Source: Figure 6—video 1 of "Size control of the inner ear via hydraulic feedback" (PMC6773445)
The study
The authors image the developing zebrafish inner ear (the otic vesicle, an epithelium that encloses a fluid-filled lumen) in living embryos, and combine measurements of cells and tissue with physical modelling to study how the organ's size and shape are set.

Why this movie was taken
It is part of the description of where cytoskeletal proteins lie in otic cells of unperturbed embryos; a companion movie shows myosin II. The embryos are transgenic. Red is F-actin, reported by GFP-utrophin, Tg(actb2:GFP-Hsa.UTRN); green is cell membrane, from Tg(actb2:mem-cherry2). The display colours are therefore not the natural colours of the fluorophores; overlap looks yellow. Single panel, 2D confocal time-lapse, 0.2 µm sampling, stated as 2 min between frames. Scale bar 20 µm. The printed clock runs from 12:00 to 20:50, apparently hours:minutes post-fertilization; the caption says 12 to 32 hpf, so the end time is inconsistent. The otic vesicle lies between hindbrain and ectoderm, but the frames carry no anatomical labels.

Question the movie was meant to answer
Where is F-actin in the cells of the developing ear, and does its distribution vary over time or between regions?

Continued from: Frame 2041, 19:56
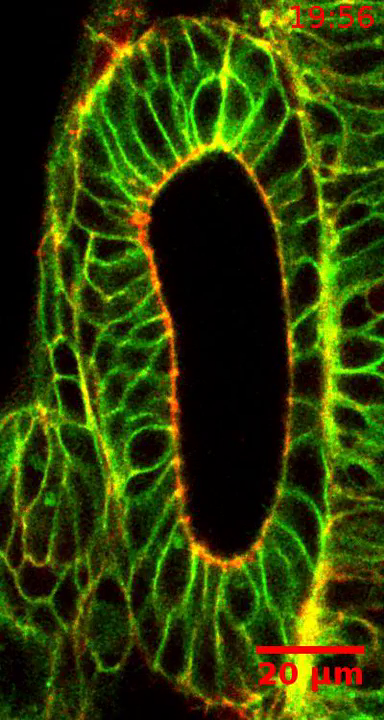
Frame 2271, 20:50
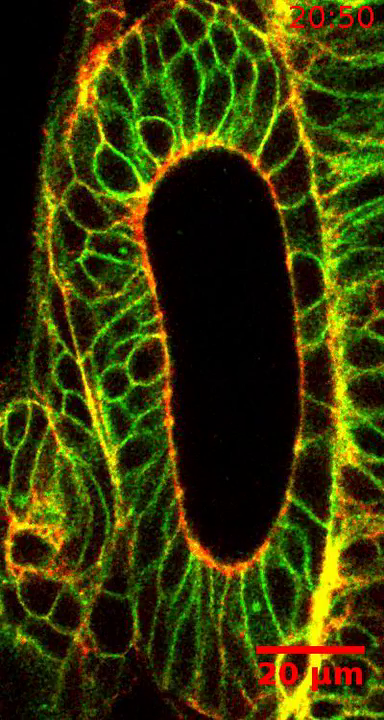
The presumed otic vesicle keeps widening, by a similar amount along most of its length. Between 19:56 and 20:50 the lumen gains about 2.5–3 µm at its upper, middle and lower levels, reaching roughly 27, 25 and 23 µm, and its sectioned area grows by about 16%, while its length changes little. Outer width grows by about half as much. The medial wall stays near 7 µm, and the lateral wall thins by 1–2 µm at mid-level, so wall growth and fluid gain only partly keep pace. The upper pole's basal ends become a mosaic of polygons, so section drift contributes.

Cells keep dividing against the lumen. One at the lower lateral corner is rounded by 20:05, is notched from the side away from the lumen at 20:07, and is two daughters by 20:09, both touching the lumen; they lengthen again by 20:13. Another rounds at the upper medial corner until 20:36 and gives way to smaller profiles by 20:38. Two rounded profiles sit at the upper lateral corner from about 20:43, with no parent seen.

The lateral wall and poles keep a brighter utrophin lining than the thin medial wall, about 1.5-fold. The upper lateral knob broadens into a persistent patch where narrow cell ends converge, making a local apical F-actin enrichment more plausible. Beyond the vesicle, an F-actin-rich ring appears around a profile in the lateral tissue from 20:23, its identity uncertain.

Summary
The presumed ear is an epithelium that builds an actin-rich apical surface and then probably inflates a lumen behind it. At 12:00 its cells are solidly packed, with no shared apical face. By 13:47 many lie in columns meeting at an internal seam, and F-actin becomes nearly continuous along this apical line by 15:43. A dark space opens at the lower end from about 15:58, and by 16:17 there are probably two lumen pockets, one at each end. The lower one lengthens and, by 16:57, they appear as one cavity about 65 µm long, although section drift blurs when they joined. The lumen then widens at mid-level from about 8–9 µm (17:34) to 25 µm (20:50), but lengthens only to about 75–78 µm. Both side walls thin: the medial wall from about 12 to 7–8 µm at mid-level, mostly before 18:49, and the lateral wall more slowly and throughout. Outward growth supplies roughly half of the later widening. Fluid pressure is the likely driver, but it was not measured. Cells repeatedly round up against the apical surface and divide there.

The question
Location is clear: F-actin concentrates on the apical, lumen-facing surface, while lateral faces stay weak (16:02, 17:34, 20:50). Change over time is also clear: there is no shared apical enrichment at 12:00, patches and short bars by 14:33, a nearly continuous line by 15:43, and a continuous lining from about 16:57. The lining also differs between regions: from 17:20 to 20:50 utrophin is persistently brighter on the lateral wall and both poles than on the medial wall, by about 1.3- to 1.6-fold at its peak. The companion myosin II movie, of another embryo, shows the same bias. The membrane marker is brighter there too, so crowded narrow apices or an oblique cut explain part of it, especially at the poles; the absolute actin difference is not settled. The local lateral patches (lost by 18:49, and again at the upper lateral corner to 20:50) are less secure. Basal signal along the hindbrain border overlaps strong membrane signal from two tissues, so its owner is unresolved.

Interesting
1. The medial wall, which has the weakest apical F-actin and membrane signal, becomes the thinnest and squattest, while polar cells with a bright lining stay tall (17:34–20:50). A weaker apical actomyosin cortex may yield more to lumen pressure, or stretching may dilute it. I am sure of the shape difference, fairly sure of the brightness difference, unsure of cause. 3D segmentation, regional laser ablation and lumen puncture would test it.

2. The lumen may start as two pockets that join, the lower one extending along the apical line (15:58–16:57). Fluid could be peeling apices apart, or the section may have entered an existing connection. The myosin II movie also passes through two cavities divided by a contractile-looking bridge, so I am fairly sure of two pockets, less sure of when they joined here. Fast volumetric imaging with a lumen dye, and blocking ion transport, would separate these.

3. Dividing cells are cleaved from the basal side toward the apical surface, leaving both daughters in contact with it (14:19, 15:34, 15:45, 16:26, 16:37, 17:33, 19:50, 20:07). This could keep the epithelium sealed while it holds fluid. I am sure of the furrows' direction in this plane; sealing is a guess. Whether divisions also add wall area or soften the wall is open. Junction-labelled 3D imaging, a leak dye and mitotic block, measuring wall thickness and lumen volume, would test it.

